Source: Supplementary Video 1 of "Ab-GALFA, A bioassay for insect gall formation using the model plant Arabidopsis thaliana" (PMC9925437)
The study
The authors soak whole 4-day-old Arabidopsis thaliana seedlings in a water extract of ground bodies of Schlechtendalia chinensis, an aphid that makes galls on the Chinese sumac Rhus javanica. They ask whether the extract affects the development of this model plant, and compare it with water, extracts of non-galling aphids and a mixture of plant hormones.

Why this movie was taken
It belongs to the first description of how seedling roots look under the light microscope when given the extract. It shows the root-tip region of one seedling in a single greyscale panel, apparently transmitted light with no fluorescent marker. The file's caption gives no details; from where the text cites it, the root is taken to be in S. chinensis extract, but no label confirms this. The plants are presumably wild type (Col-0). The movie has 30 frames and appears to be a time-lapse; frame interval, total duration, extract concentration and scale are not stated, and no clock or scale bar is visible in the frames supplied.

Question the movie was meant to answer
Does the form of the root-tip region change during exposure to the extract, and if so, where and how?

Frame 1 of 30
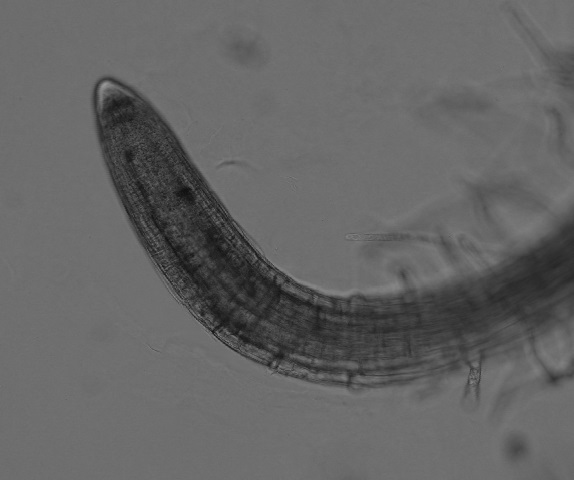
This Arabidopsis root grows from its tip: stem cells behind the protective cap feed a meristem of small, dividing cells, whose descendants then elongate by taking up water into their vacuoles while their walls yield, and finally differentiate. In the epidermis, hair-forming cells bulge and send out tip-growing root hairs. Auxin, cytokinin and ethylene are known to set where each step begins, so a gall aphid extract that mimics or disturbs these signals could shift the zones, swell cells or induce ectopic divisions. Non-galling aphid extracts and a hormone mixture test how specific any such effect is.

At the start the root is organised normally. A pale cap covers a smoothly tapered apex, and the meristem behind it is dark and finely grained, as expected of small cytoplasm-rich cells that scatter light. Further back, longer cell files and cross walls mark the transition into elongation, and hairs emerge beyond the bend; one long, slender hair still holds granular cytoplasm to its rounded end, consistent with a living cell. The single curve probably reflects earlier unequal elongation on the two flanks, though how the root was mounted could also contribute. No local swelling or callus-like outgrowth is evident. How long the root has already been exposed is unknown.

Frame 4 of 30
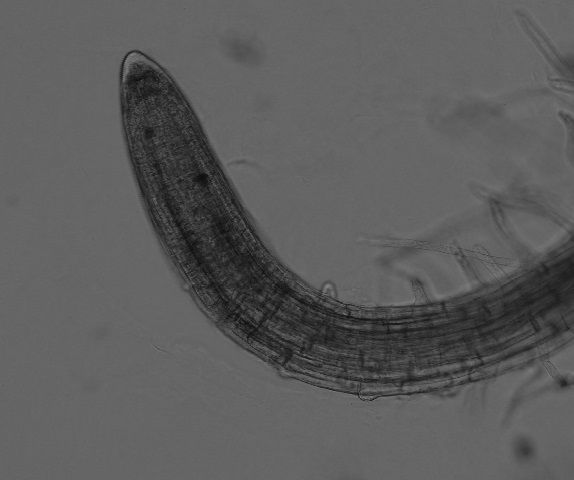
The root is probably still elongating, while its epidermis starts new root hairs. The two dark spots in the meristem keep nearly the same distance from the apex, whereas the gap between them and an outer-flank hair bulge widens modestly. This fits growth behind the meristem, where turgor stretches yielding walls and pushes the apex forward. The whole root also shifts and turns against fixed debris, so not all of the apex's displacement is growth.

On the inner flank, just behind the bend, a small dome appears and enlarges, closer to the apex than the established hairs; another bulge becomes prominent on the outer side. These are probably hair-forming cells localising wall loosening before tip growth, as known in Arabidopsis, although sharper focus on the older region exaggerates their appearance. The long hair shows no clear extension. The meristem keeps its taper, without swelling, so there is no distinctive extract effect yet; normal development could explain all of this.

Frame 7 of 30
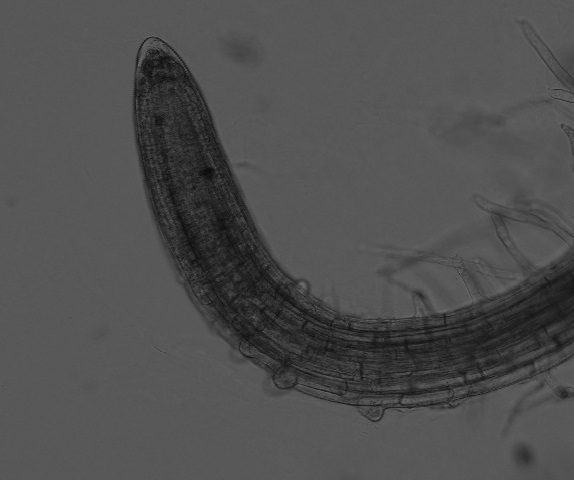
The root is starting hairs progressively nearer its tip while the tissue behind the meristem keeps elongating. On the outer flank, the low bulge on an older cell rises steadily into a dome, the next one rounds up into a small sphere, and a third appears apical to both. On the inner flank, the earlier dome stops enlarging and becomes a blurred, pointed stub, and a new knob rises closer to the apex. Whether that first dome has stalled or has only turned out of focus is not clear yet.

The meristem's two dark spots stay within about 1% of their distance from the apex, yet move away from the outer bulges, so the gain in length lies behind the meristem. The tip swings by about seven degrees, but the older root turns almost as much and the bend hardly changes. The root is therefore mainly turning as a body, and unequal growth of the two flanks is not needed to explain it.

The newest bulges lie about three and a half root widths behind the apex, compared with a little under four for the first inner dome. Ethylene or auxin is known to slow elongation and bring hair initiation nearer the tip, so the extract might be acting similarly, but without a water control this remains a guess. Established hairs show no clear extension, and the meristem keeps its taper.

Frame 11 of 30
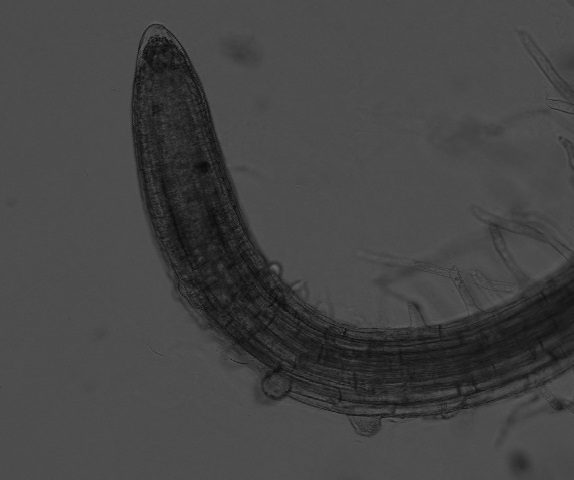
Several epidermal bulges now look like swelling cells that fail, not root hairs in the making. The oldest outer bulge rounds up around a clear inner compartment, probably a vacuole, then between two successive frames becomes a broad, flat-sided mass of granular cytoplasm that changes little afterwards. Such a jump suggests vacuole collapse or rupture when a loosened wall could no longer hold turgor; refocusing alone would not easily explain the new shape.

The next outer bulge keeps swelling into a sphere without forming a tube. The third loses its rounded outline, and the inner-flank knob turns pointed and blurred while a new one appears closer to the apex. This weakens my reading of simple hair initiation moving tipward: a wave of swelling and failure fits too. Extract toxicity or osmotic stress could cause it, but no control is shown.

The distance from the meristem to these bulges still increases by roughly 5%, now on both flanks, so elongation probably continues, and the meristem keeps its taper.

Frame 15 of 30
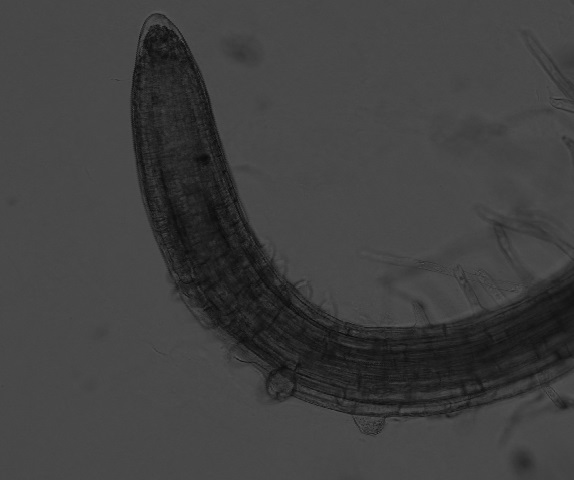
The root keeps elongating while bulging spreads to still younger epidermal cells. On the inner flank, a new rounded bulge appears just apical to the knob from the previous interval, grows into a clear dome, then loses its sharp outline in the latest frame. The knob itself dims and blurs as its neighbour rises. This repeat supports a wave moving tipward, but the meristem's dark spots also soften, so refocusing or root rotation could hide intact cells and collapse is not proven here.

The outer spherical cell neither widens much nor makes a tube. Its contents look slightly more granular, yet its outline holds, so the wall probably still contains its turgor. The older granular mass stays unchanged, consistent with a dead or arrested cell.

The distance from the meristem to the sphere grows by about 4%, so elongation continues behind a normally tapered meristem. Any disturbance therefore seems strongest in epidermal cells at hair-initiation age, though without a control the extract cannot be blamed.

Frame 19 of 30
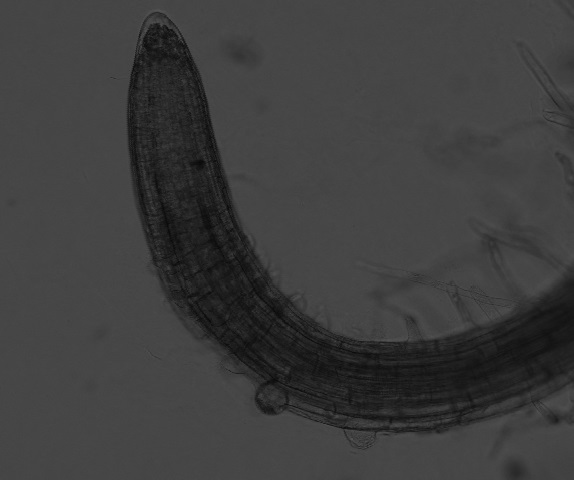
The root begins to swell sideways just behind the meristem while it still lengthens. About three root widths from the apex, where cells should be stretching along the root, its diameter grows by about 4%, and deeper files are also pushed apart. The meristem and older root keep their diameters. Cells there are therefore expanding radially as well as lengthwise, as happens in other work when ethylene signalling or weakened cellulose walls disturb directional growth. The cause here is unknown.

The gap from apex to sphere grows by about 3%, more slowly than early in the movie if frames are evenly spaced. The gap from sphere to the older granular mass does not grow, so lengthening is confined to younger tissue.

The sphere widens by roughly a tenth and stands further out from the flank, still without a tube. It probably keeps its turgor, with its wall yielding all round rather than at one pole as in a normal hair. On the inner flank, another small dome rises nearer the apex, loses its crisp outline within a few frames and persists as a low stub. The projections behind it also remain and hardly change. Their walls survive, so they are either stalled hairs or burst cells. The meristem stays tapered and shows no outgrowth.

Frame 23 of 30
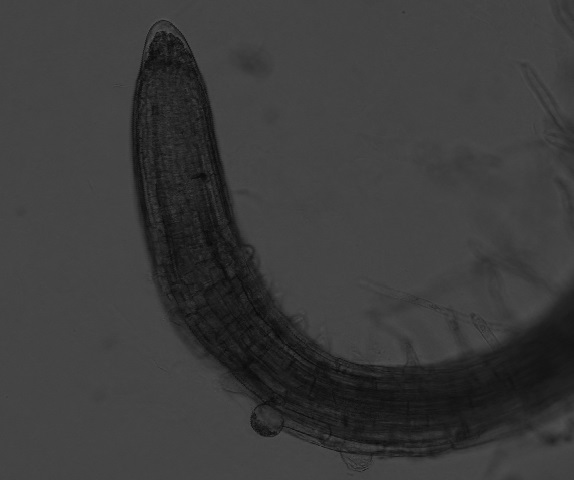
The transition zone keeps swelling radially and the thickened part extends further back along the root. The diameter about three root widths behind the apex gains another 4%, and slightly older tissue behind it now widens by about 6%, while the meristem holds its width. The apex-to-sphere distance grows by only about 2%, so lengthening has slowed while sideways expansion continues. The sphere and the older granular mass hold their spacing, so older epidermis remains non-growing.

The sphere has almost stopped widening. Its contents clear centrally and its granules lie against one side. A large vacuole pressing cytoplasm to the wall would look like this, although a focus change could also sharpen the boundary. Its intact round outline argues against rupture, and it still makes no tube.

On the inner flank, a new rounded dome rises late in the interval. It lies just apical to the previous small one, which is still visible as a blurred stub behind it, so this is probably a neighbouring cell starting afresh. Bulging therefore continues in young epidermis.

Established hairs do not visibly lengthen. A short one shows granular contents and a rounded internal body as it comes into focus, while the surrounding older root blurs. The meristem stays tapered, with no gall-like outgrowth.

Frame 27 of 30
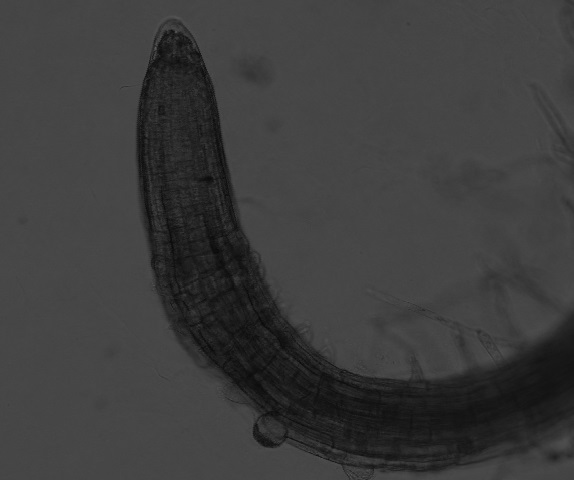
Radial swelling now forms a visible shoulder where the meristem gives way to wider tissue, and epidermal bulging appears on both flanks there. The thickened zone gains another 3% in diameter and its older part about 7%, while the meristem is unchanged. Deeper files bow outward too, so more than the epidermis is widening.

The apex-to-sphere distance grows by about 3%. About a third of this gain lies between the apex and the more basal dark spot, so slow meristem growth may contribute, although the softened cap outline suggests the tip has also tilted or changed focus. The sphere and the older granular mass keep their spacing.

On the outer flank, a small bulge emerges late in the interval, level with the youngest inner one. Opposite it, the rounded inner dome is clear at first, then abruptly looks lower and loses its outline. This repeats the fate of its older neighbours: a smooth dome for a few frames, then a sudden change and no further growth. Bursting of a weak, still expanding wall would fit, but rotation out of focus could look the same in any one cell.

The sphere widens only a little and keeps its granular crescent around a clear interior, which supports an intact vacuole. Established hairs still do not lengthen.

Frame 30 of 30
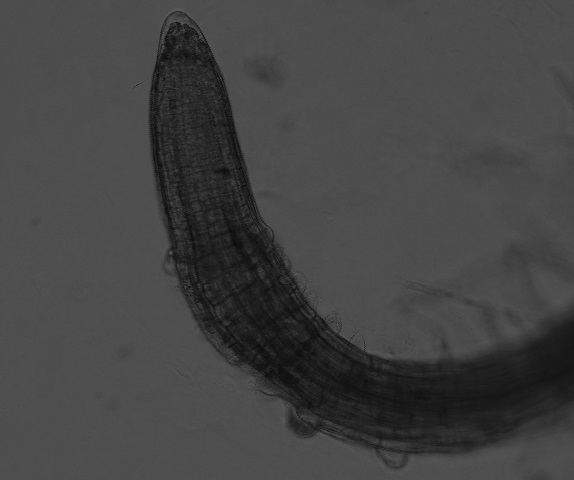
The root ends the movie swollen just behind a meristem of normal width. The diameter there is now about 17% greater than at the start and steps up abruptly at the end of the meristem. Deeper files bow outward with the epidermis, and many cells look about as wide as long. The apex-to-sphere distance grows only about 1%, so lengthening is slow while cells still expand sideways.

Epidermis at this shoulder keeps bulging. On the outer flank, the young bulge swells into a rounded, partly clear dome, fastest between the last two frames. On the inner flank, a smooth new bulge rises just apical to the previous youngest one. The older projections behind it sharpen as they come into focus and are short and pointed, with fine granules at and just beyond their tips. Escaped cytoplasm would look like this, so some of these cells have probably burst, although stalled hairs with debris stuck to them remain possible.

The older granular mass now shows a smooth, rounded wall. A wall outlasts its cell, so this neither proves nor excludes that its contents collapsed. The sphere darkens and blurs, but rotation or refocusing could hide its vacuole.

The meristem stays tapered and no localised outgrowth develops. The extract may redirect expansion and weaken hair-forming walls, but that needs the water control.

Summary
An Arabidopsis root lengthens when cells leaving the meristem expand under turgor. Hair-forming epidermal cells then loosen a wall patch, bulge and normally grow a hair from its tip. No clock is shown, so frame numbers give the times. At frame 1 the tip was smooth, with hairs only on older tissue. By frame 7, domes had appeared on both flanks. From frame 7 to 30, the distance from apex to spherical cell grew by almost a fifth, also when measured along the bend, while that from sphere to the next older bulge stayed nearly constant. Growth was therefore confined to younger tissue, and it slowed by about half if frames are evenly spaced. From about frame 15, the zone just behind the meristem swelled radially, and by frame 30 it was about 17% wider than at the start, deeper tissue included. The meristem and older root changed little in width. Bulging spread tipward. Most new domes stayed smooth for only a few frames, then changed abruptly and stopped growing, probably burst or stalled. One outer dome was instead a sphere by about frame 9 and stayed tubeless. Established hairs did not visibly lengthen.

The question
Yes as to form, not as to cause. The root tip changes where elongation begins and hairs start. Frames 1 and 7 show new bulges on a previously smooth surface, frames 15 to 30 show the root thickening behind the meristem, and frame 30 shows a shoulder there, with domes on it and short projections behind. The meristem and cap keep their general shape, and no localised gall-like outgrowth appears. The movie does not show that the extract is the cause: treatment is unconfirmed, exposure time is unknown, and only one root is seen, without a water control. Focus changes and rotation make the fate of individual bulges uncertain.

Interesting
1. Slower lengthening, radial swelling and bulges moving from about three and a half to two and a half root widths behind the apex occur together. Stress and the ethylene precursor ACC are known to shorten the first hair-bearing cells (PMC3502322), and ethylene swells roots through auxin in rice (PMC9335218). This aphid's bodies contain auxin and cytokinins (PMC7243852), so hormone action is plausible. Weakened cellulose walls are a rival, since they also make the transition zone bulge (PMC5786559). I am confident of the swelling, not its cause. Compare water, the hormone mixture and non-galling extract, with ethylene-insensitive mutants, an auxin reporter and microtubule imaging.

2. Domes end abruptly, some with granules beyond their tips, while one cell becomes a large tubeless sphere. Walls may be too weak, or growth may lack a focused pole. Mutants lacking the wall protein LRX1 make swollen hairs that often burst (PMC7357788). Confidence in bursting is moderate. Use a viability dye, ROP2 and calcium markers, and a fixed focal plane.

3. The root advances while established hairs stay about the same length. Tip growth may be more sensitive than axial elongation, or these hairs may already have been mature. Confidence is low because focus varies. Measure young hairs before and after adding extract, matching osmolarity and pH, then wash it out.

